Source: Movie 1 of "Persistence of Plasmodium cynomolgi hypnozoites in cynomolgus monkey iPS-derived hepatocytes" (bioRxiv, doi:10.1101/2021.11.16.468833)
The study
The authors reprogram skin fibroblasts of cynomolgus monkeys (Macaca fascicularis) into induced pluripotent stem (iPS) cells, turn these into hepatocyte-like cells, and infect those with Plasmodium cynomolgi sporozoites to study the liver stages.

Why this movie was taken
It belongs to the characterisation of the iPS cells before any hepatocyte work, in which their potential to form the three germ layers was tested. This is the mesoderm test. iPS cells (apparently the selected clone #13) were seeded in ultra-low-attachment 96-well plates, where they form embryoid bodies (rounded cell aggregates), and were then kept in a mesoderm induction medium. An embryoid body is filmed after 10 days of differentiation. There are no parasites. The image looks like transmitted light, with no fluorescent marker described, in a single panel. It may have been filmed off a screen or by hand, so shifts of the whole picture may come from the camera. Frame interval, duration and scale are not stated.

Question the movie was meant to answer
What, if anything, does the embryoid body do during the recording, and does it bear on whether these cells can form mesoderm?

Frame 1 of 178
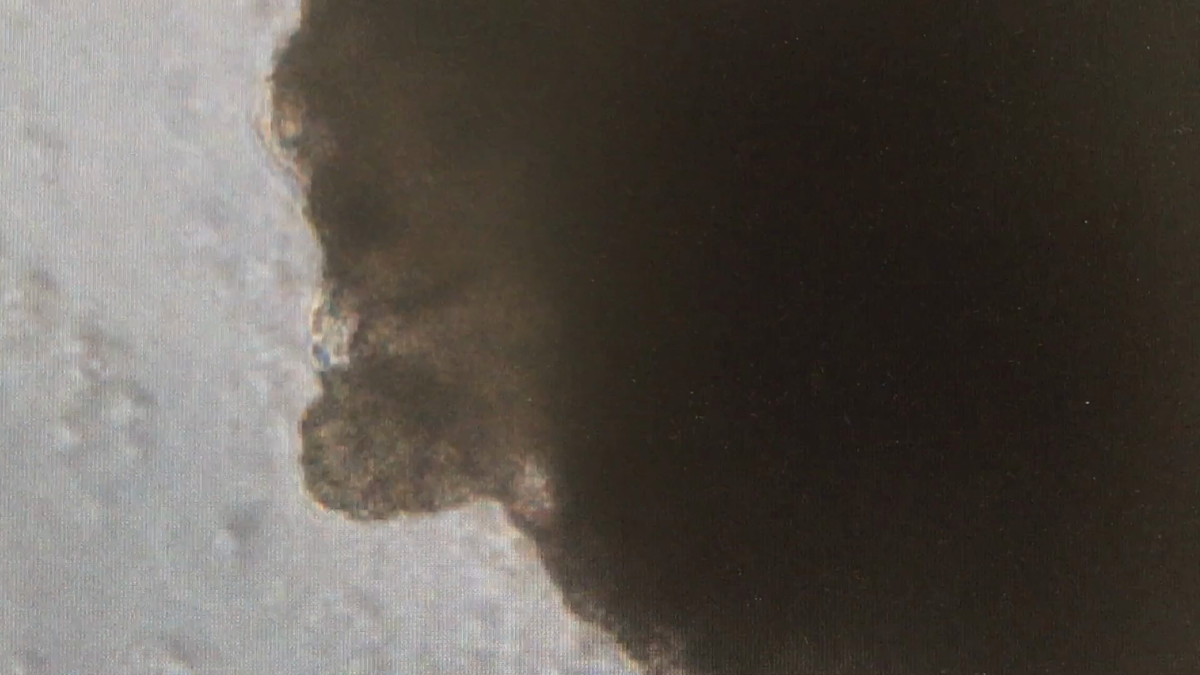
The iPS cells have cohered into a single embryoid body that, after ten days in mesoderm medium, is a thick, multilayered tissue. Its core is packed so deeply that almost no light passes, while the thinner rim still transmits some. Cells in such aggregates are typically held together by cadherin junctions, and on a non-adhesive surface they bind each other rather than the plastic. In other pluripotent cultures, Wnt, BMP and Activin/Nodal-type signals push cells through a primitive-streak-like state into mesoderm, which can yield cardiac, vascular, blood or smooth-muscle lineages; this medium's composition is not given.

The margin has lost the smooth contour of a young aggregate: a rounded lobe bulges from it, probably from uneven local growth or tissue sorting, and small translucent pockets at the edge could be vesicles, fluid-filled spaces or loosened cells. None of this identifies a germ layer.

The informative test is functional. If cardiomyocytes have formed and coupled electrically, calcium-triggered actomyosin contraction should deform the tissue rhythmically, with the lobe and rim moving relative to each other and to the surroundings; a shift of the whole picture would not count. One still frame cannot show whether the tissue contracts.

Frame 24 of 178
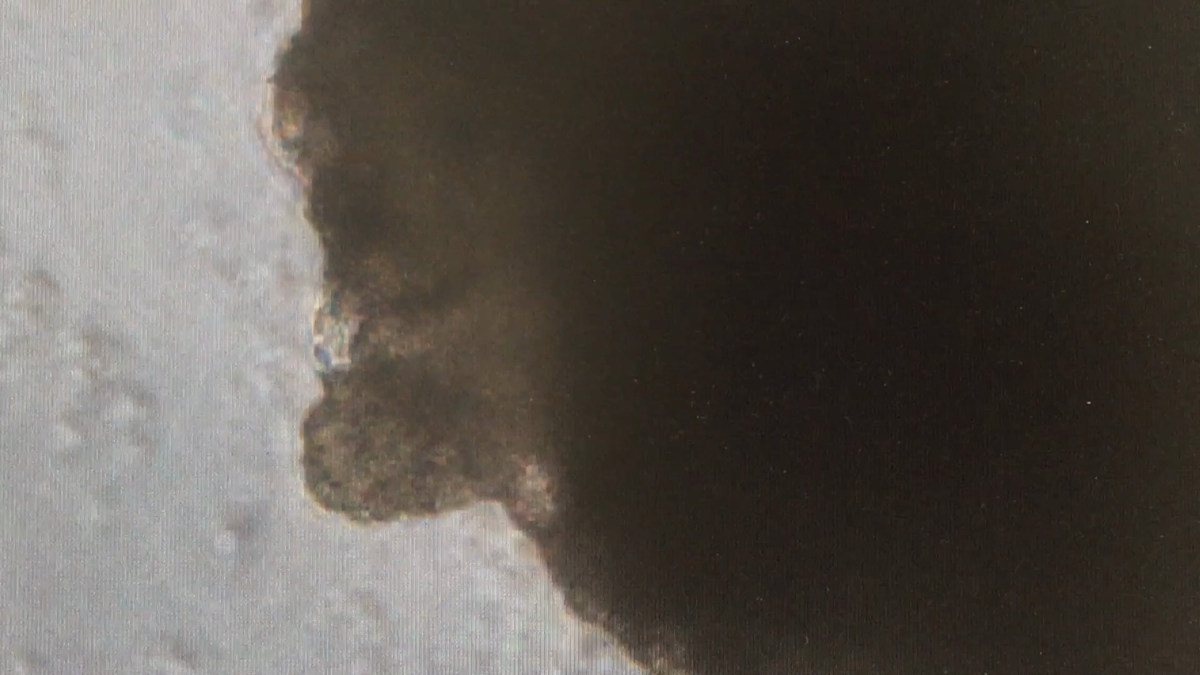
The embryoid body does not contract over this interval. The lobe keeps its outline and its angle to the main mass, and the translucent pockets keep their shape and spacing. The only motion of the tissue relative to the particles in the medium is a shared settling of the whole margin, about 1% of the lobe's width or less, which fades over the first dozen or so frames. It could be the last of an earlier movement or a slow drift of the body; no shortening can be attributed to it.

This does not argue against mesoderm. The frame interval is unknown, but if the recording runs at ordinary video rate, the stretch lasts under a second. Pluripotent-cell-derived cardiomyocytes in other cultures often beat about once a second or slower, so a relaxed phase between beats could fill it: calcium returned to the sarcoplasmic reticulum or pumped out, and few actomyosin cross-bridges engaged. The tissue may equally contain no cardiomyocytes, too few to move this rim, or beating cells hidden in the opaque core. Non-contractile mesoderm, such as blood or endothelial precursors, would also look still.

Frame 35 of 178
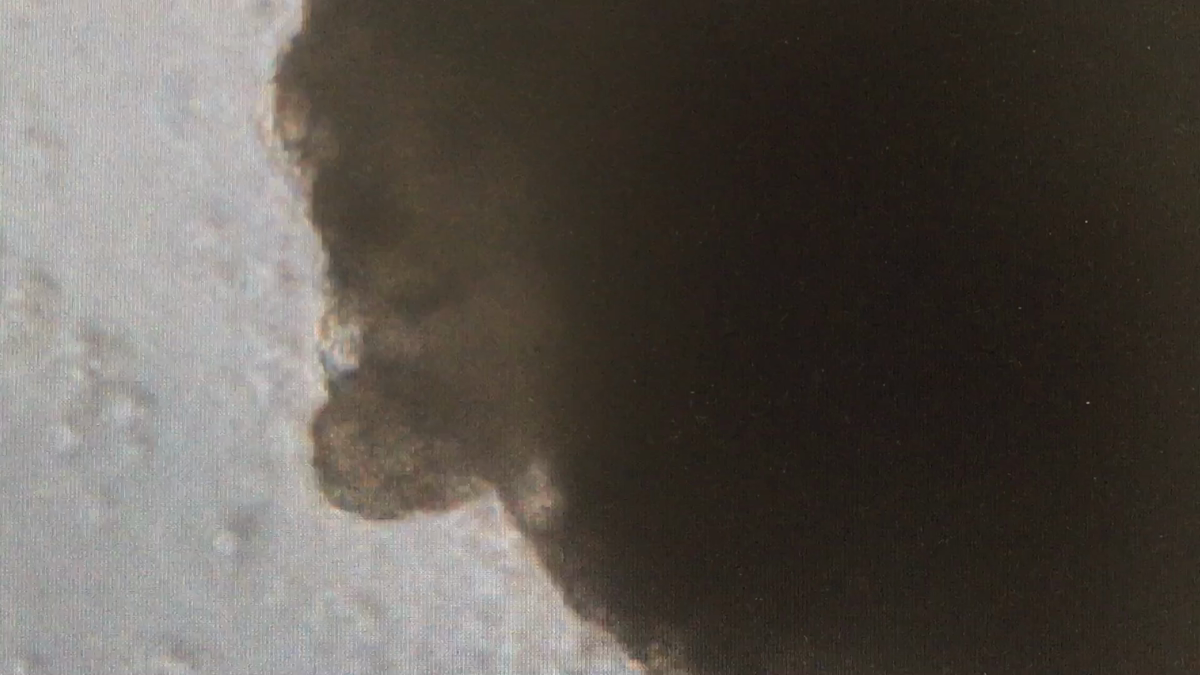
The embryoid body now twitches. From frame 30 the whole margin first shifts by about 1% of the lobe's width, mostly toward the core, and at frame 35 the tissue abruptly draws its lobe inward by about a twentieth of its width. The cleft beneath the lobe sharpens, and the pocket above it is pulled inward and loses crispness, probably because the tissue moves during the exposure or shifts in depth. The upper rim moves much less in this pull and the particles in the medium stay in place throughout, so the tissue is moving rather than the camera. The small early shift may come from cells contracting out of sight before the lobe is pulled.

Such a sudden onset suits excitable, muscle-like cells. Probably an action potential admits calcium, troponin releases its block on actin, and myosin shortens the sarcomeres together across gap-junction-coupled cells. The lobe may be contracting itself or being towed by cells in the core. Cardiomyocytes, a mesoderm derivative, are the likeliest source; other cynomolgus iPS cells gave contracting cells after about ten days of cardiac differentiation (PMC10969578). Smooth muscle usually shortens more slowly, while skeletal muscle remains possible. One twitch does not establish a rhythm; relaxation and repetition would.

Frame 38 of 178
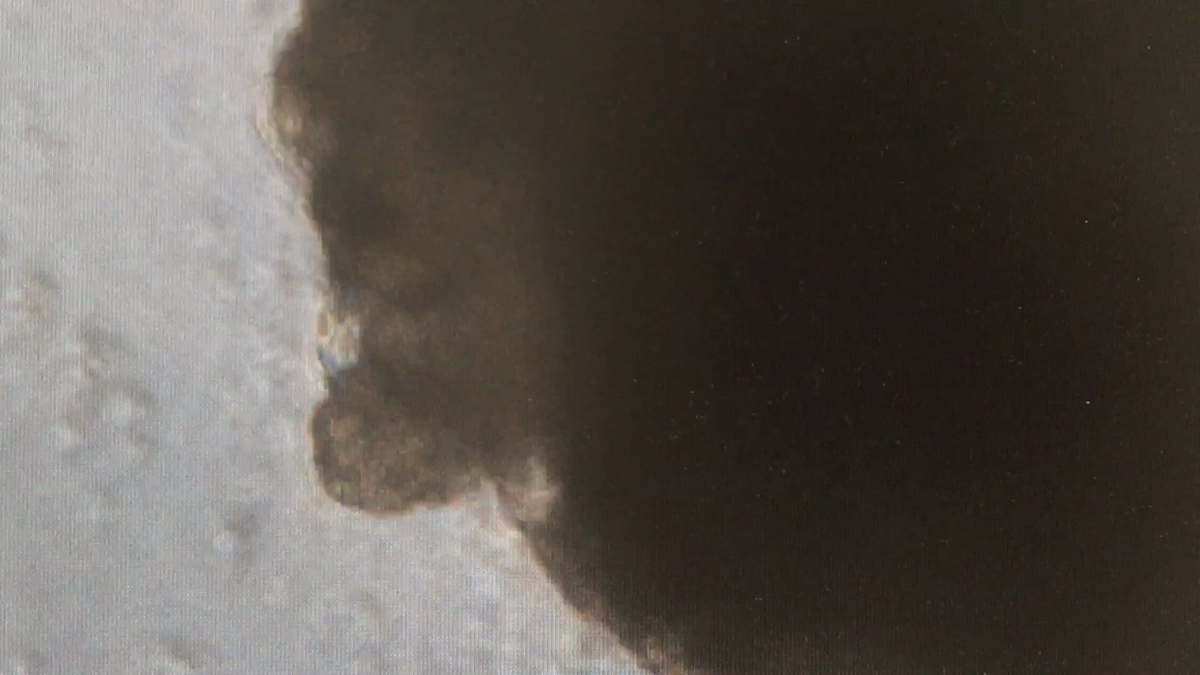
The embryoid body keeps its lobe drawn in through frame 37, and at frame 38 a second movement begins: the whole visible margin slides along itself, in the direction from the lobe toward the upper rim. The lobe, the edge below the cleft and the upper rim all move by roughly 3% of the lobe's width while the particles in the medium stay in place, so this is a broad displacement of the tissue, neither confined to the hinge nor a shift of the picture. The translucent patch at the hinge spreads toward the edge, and the cleft stays sharp.

The lobe has not relaxed, since its inward displacement relative to the upper rim is slightly larger than before. Contracting cells in the opaque core or elsewhere in the body are probably now pulling on the margin or rocking the unattached aggregate, while the lobe is still held in. A tilt in depth, letting more light through the hinge, is another reading. The movement arrives in a single-frame step, which may come from compression or a slowly refreshing screen, so it gives no reliable speed. Rhythm remains unshown.

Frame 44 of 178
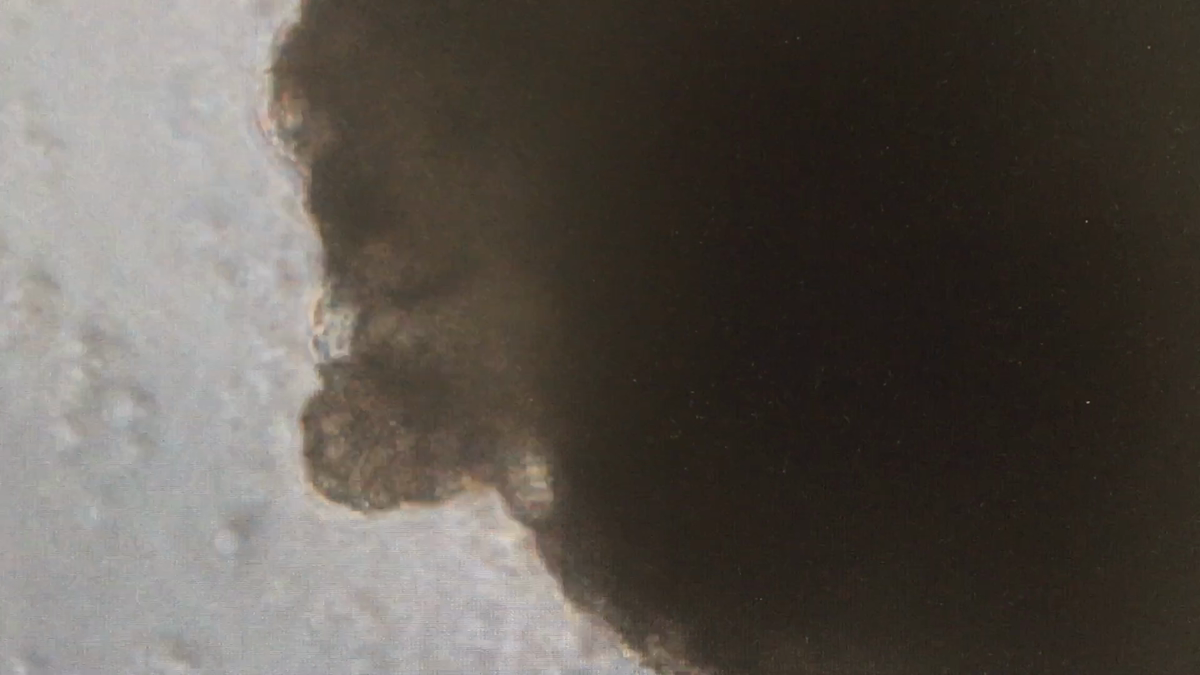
The embryoid body releases its local deformation while its overall displacement reaches its largest. The lobe stays fully drawn in through frame 40, then swings back outward from the core in two steps, at frames 41 and 44, until it is almost at its resting place relative to the upper rim. Over the same frames the lobe, the pocket, the upper rim and the edge below the cleft all slide further along the margin, to about a twentieth of the lobe's width from rest, while the particles in the medium stay still. The lobe has recoiled, but the body as a whole has not returned.

A fast shortening and slower return is usual for iPS-cell-derived cardiomyocytes (PMC3984432). Calcium is probably being pumped back into the sarcoplasmic reticulum or extruded, cross-bridges detach, and stretched matrix and neighbouring cells push the lobe back out. The continuing slide could be later activation of other cells, or passive rocking of an unattached body as tension is redistributed; these frames cannot separate them. Recovery of the lobe's position makes permanent collapse or tearing unlikely and strengthens the case for contractile, probably mesodermal, cells. This is one contraction; a second would be needed to show beating.

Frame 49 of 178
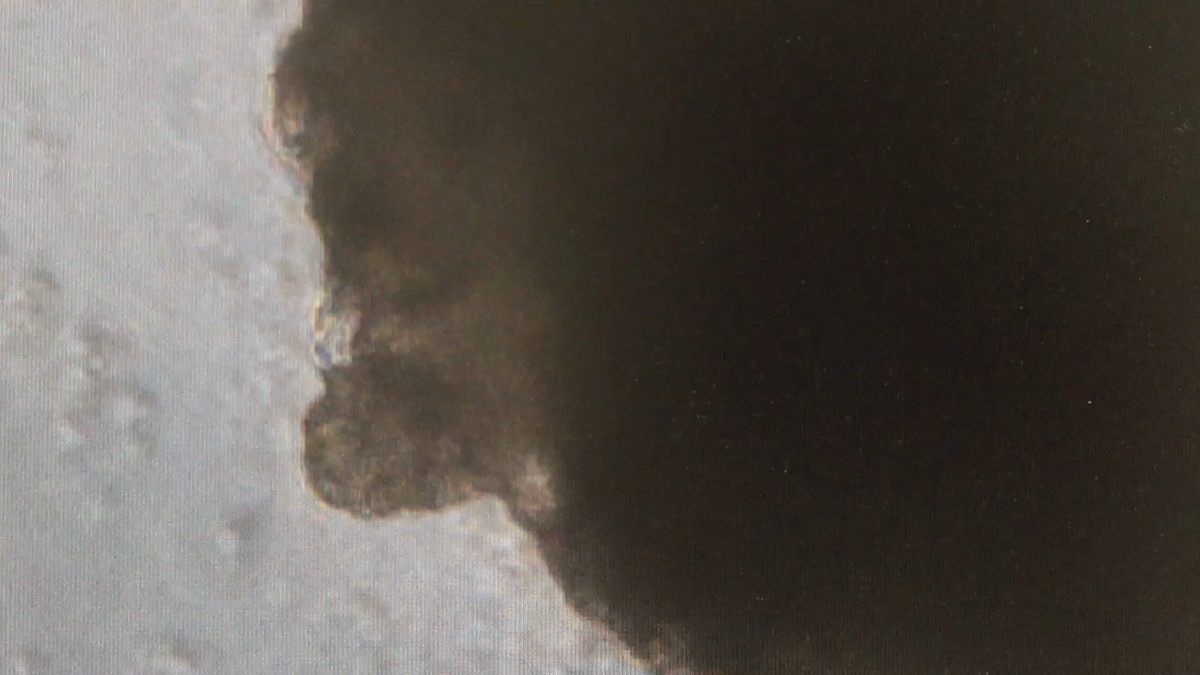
The embryoid body now makes its main return toward rest, with no second twitch. It keeps its displaced position through frame 46, and then the lobe, the pocket, the upper rim and the edge below the cleft slide back together along the margin in two steps, at frames 47 and 49. These steps undo about two-thirds of the displacement that began at frame 38, while the particles in the medium hardly move. The lobe and upper rim keep nearly the same spacing, so this is the body moving back as a unit, after the lobe's own deformation has already been undone.

Active force has probably mostly gone by now. Cytosolic calcium would be near its resting level with few cross-bridges left, so stretched matrix and cell-cell junctions can restore the body's shape; an unattached aggregate may also simply roll back. Weak tension lingering in cells out of sight could explain why the last third of the displacement remains. The tissue appears to be on its way to rest, where cardiomyocytes would regain excitability, but a repeat contraction is still needed to show rhythm.

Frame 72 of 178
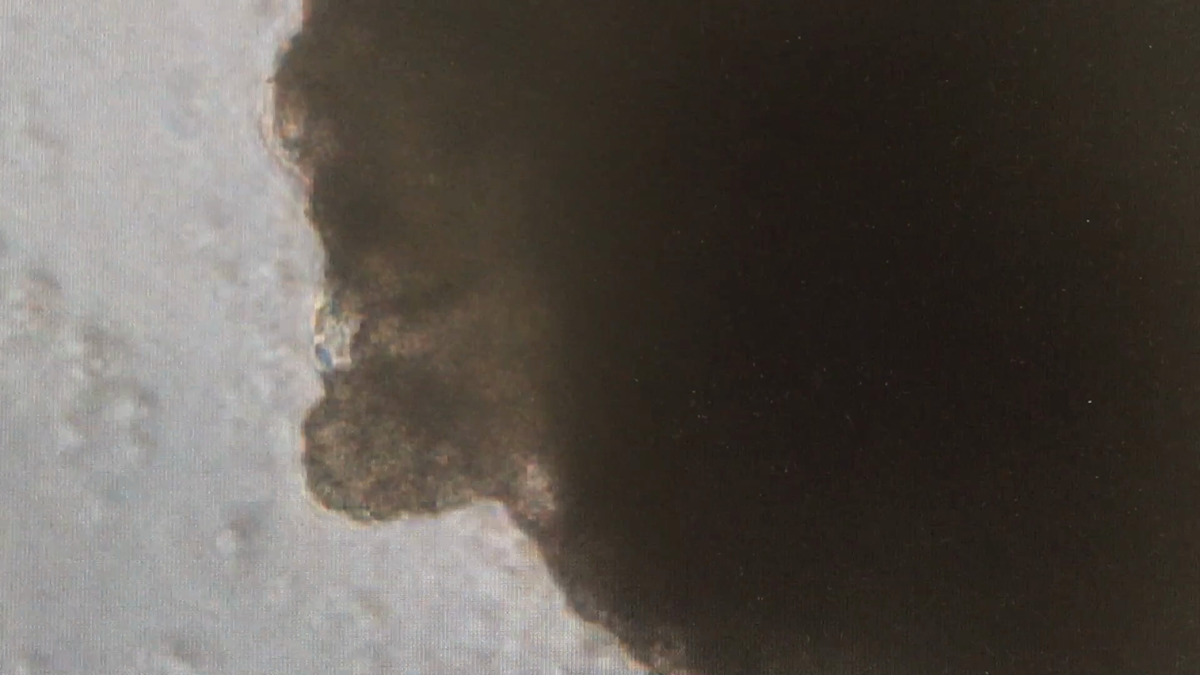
The embryoid body creeps the last of the way to rest, with no second twitch by frame 72. Until about frame 66 the whole margin, upper rim included, keeps sliding back relative to the particles in the medium by ever smaller amounts, with the remaining displacement falling to about a third every eight frames. It then holds still, and the tissue has regained its pre-twitch shape. Such a decaying return is expected of a viscoelastic aggregate, or of a body settling in fluid, once active force is gone.

About 37 frames have passed since the lobe was drawn in, so any regular beat must have a longer period than that. At ordinary video rate, if this is one, that means fewer than about 50 beats a minute. That would be ordinary: single human iPS-cell-derived cardiomyocytes beat about 12 to 66 times a minute in one study (PMC3984432). In such cells, membrane potential drifts slowly toward threshold through pacemaker currents and calcium cycling, which would be invisible here. The pause could equally mean irregular or solitary firing; only another contraction would favour a pacemaker.

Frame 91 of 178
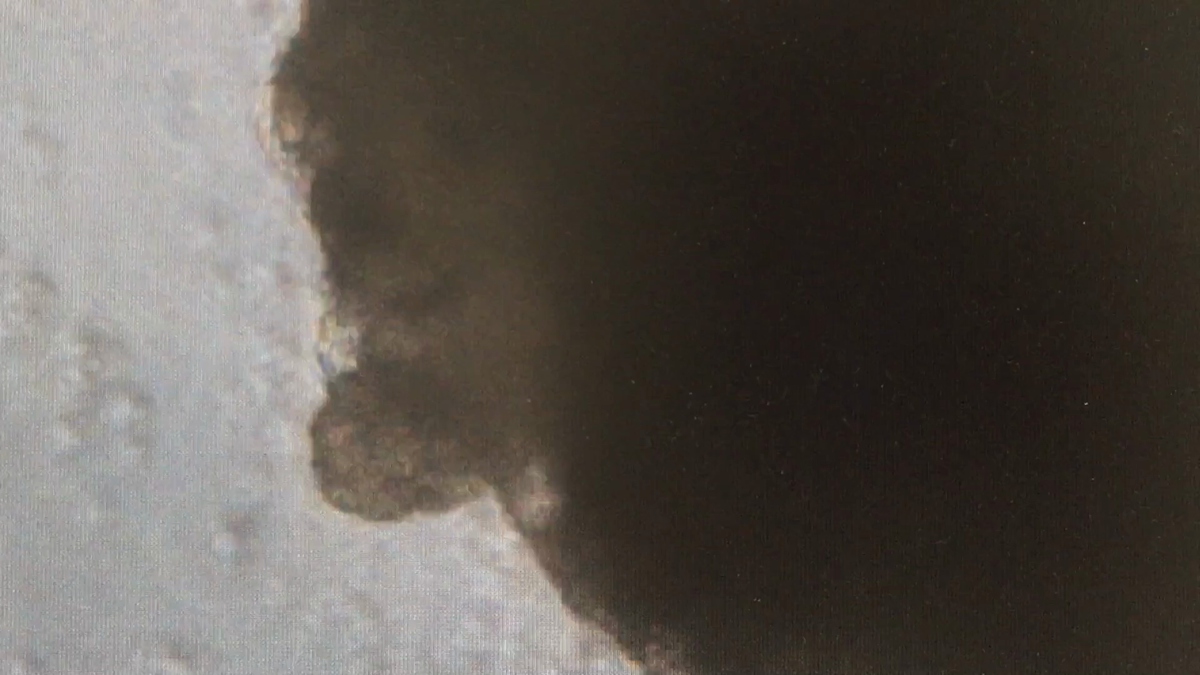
The embryoid body contracts a second time. At frame 86 the whole margin shifts by a little over 1% of the lobe's width while the particles in the medium stay put, a small movement like the one that preceded the first twitch. At frame 91 the tissue pulls its lobe toward the core, sharpening the cleft below it. The pocket above shifts inward and blurs, while the upper rim moves far less. This is nearly the same sequence and deformation as in the first twitch, so probably the same contractile cells are firing and pulling through the same attachments, rather than the lobe being nudged or settling at random.

The two inward pulls lie about 56 frames apart, roughly 32 beats a minute if the recording runs at 30 frames a second. The repeat makes a solitary event untenable and favours spontaneous, pacemaker-like excitation of coupled cardiomyocytes, which would support mesoderm formation. One interval cannot show regularity, however, and without sarcomere or cardiac markers a skeletal or smooth-muscle source is less likely but not excluded. A third contraction after a similar pause would test the rhythm.

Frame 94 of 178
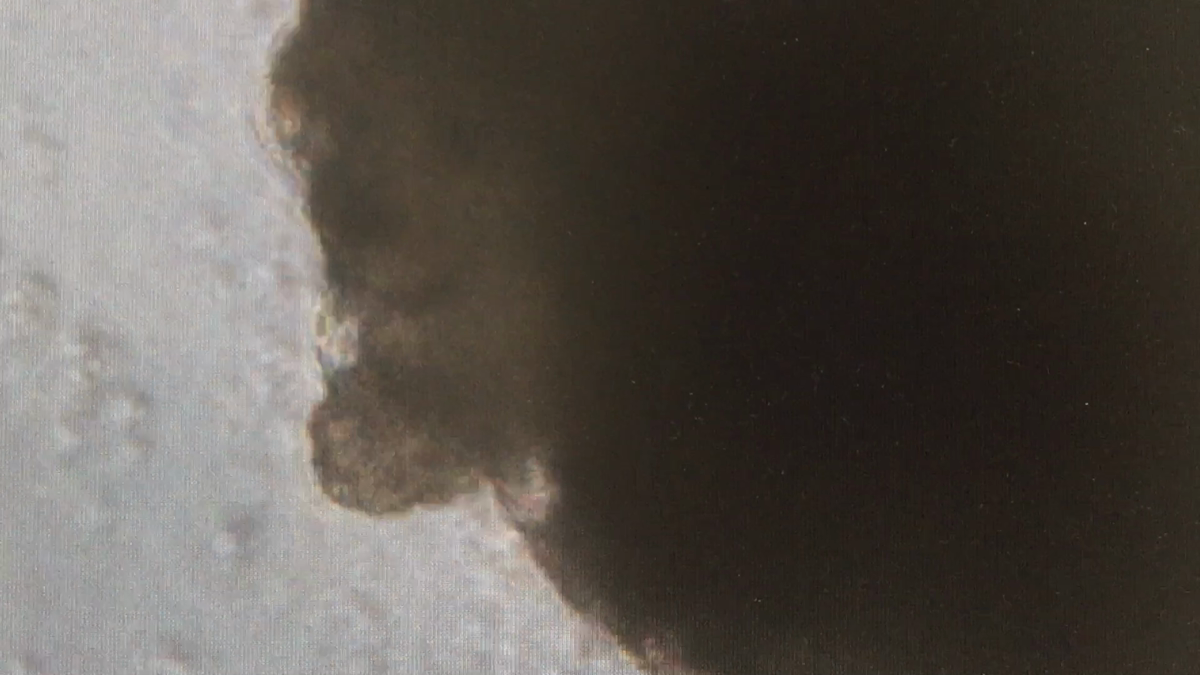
The embryoid body repeats the sequence of its first beat. It holds its lobe drawn in through frame 93, and at frame 94 the whole margin begins to slide along itself toward the upper rim. The lobe, the edge below the cleft, the pocket and the upper rim all move by roughly 3% of the lobe's width while the particles in the medium stay put. The translucent patch at the hinge spreads toward the edge, and the lobe remains drawn in relative to the upper rim.

The slide began about three frames after the inward pull in the first beat too, so the two-part movement is probably a real feature of the contraction, although compression or screen refresh may sharpen the step. Such reproducibility suggests that excitation recruits the same coupled cells in much the same order. Because the lobe is still held in, this is better read as continued or spreading contraction, or rocking of the body by it, than as relaxation. Whether the later part comes from cells activated later or from passive tilting of the aggregate cannot be told from the margin alone.

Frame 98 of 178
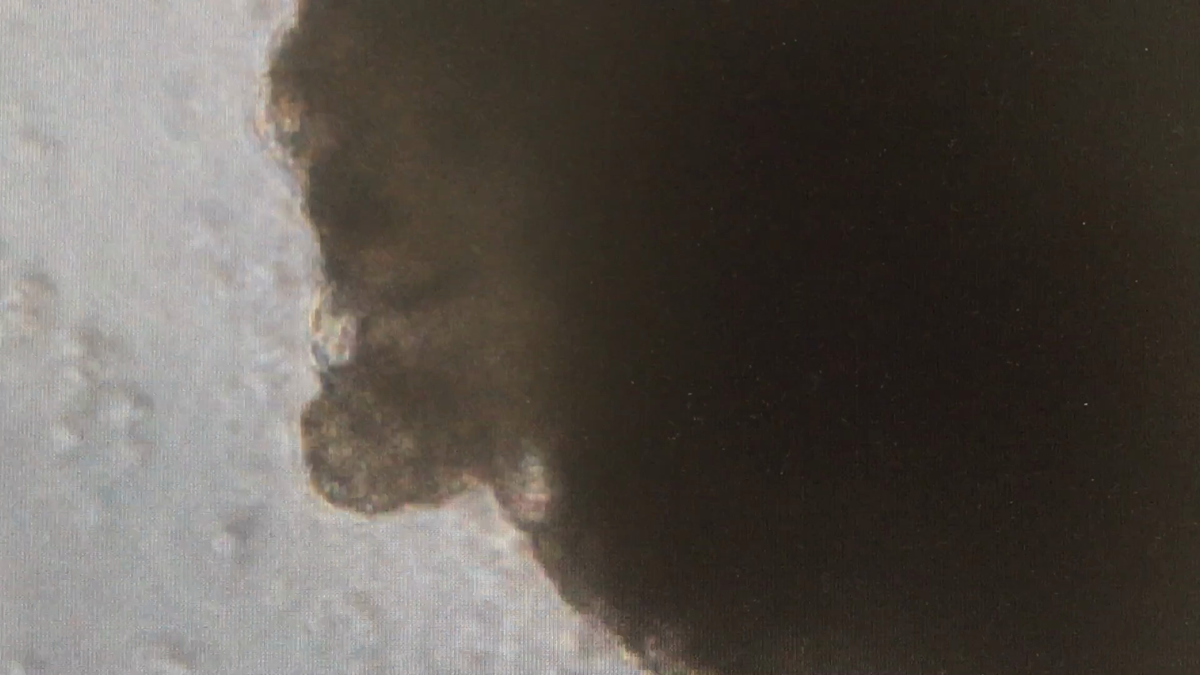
The embryoid body now lets its lobe recoil from the second inward pull, while its margin is still being displaced. The lobe swings outward from the core at frame 97, undoing about half of its inward movement, and the pocket above moves outward with it. At the same time the lobe, pocket and upper rim slide a little further along the margin, in the direction that began at frame 94. The particles in the medium move only with the slow drift of the picture.

The lobe began its return about six frames after the inward pull in both beats, so local contraction and recoil appear to follow a similar time course, as expected of the same coupled cells. As before, calcium is probably being cleared and cross-bridges detaching in the cells that pull the lobe, so that stretched tissue springs back. The whole body has not yet started back, which fits a later or slower phase elsewhere in the tissue, or passive rocking. The tissue moves mostly in steps two to three frames apart while the picture drifts in every frame, so the apparent holds may come from a filmed screen refreshing slowly rather than from pauses in the tissue.

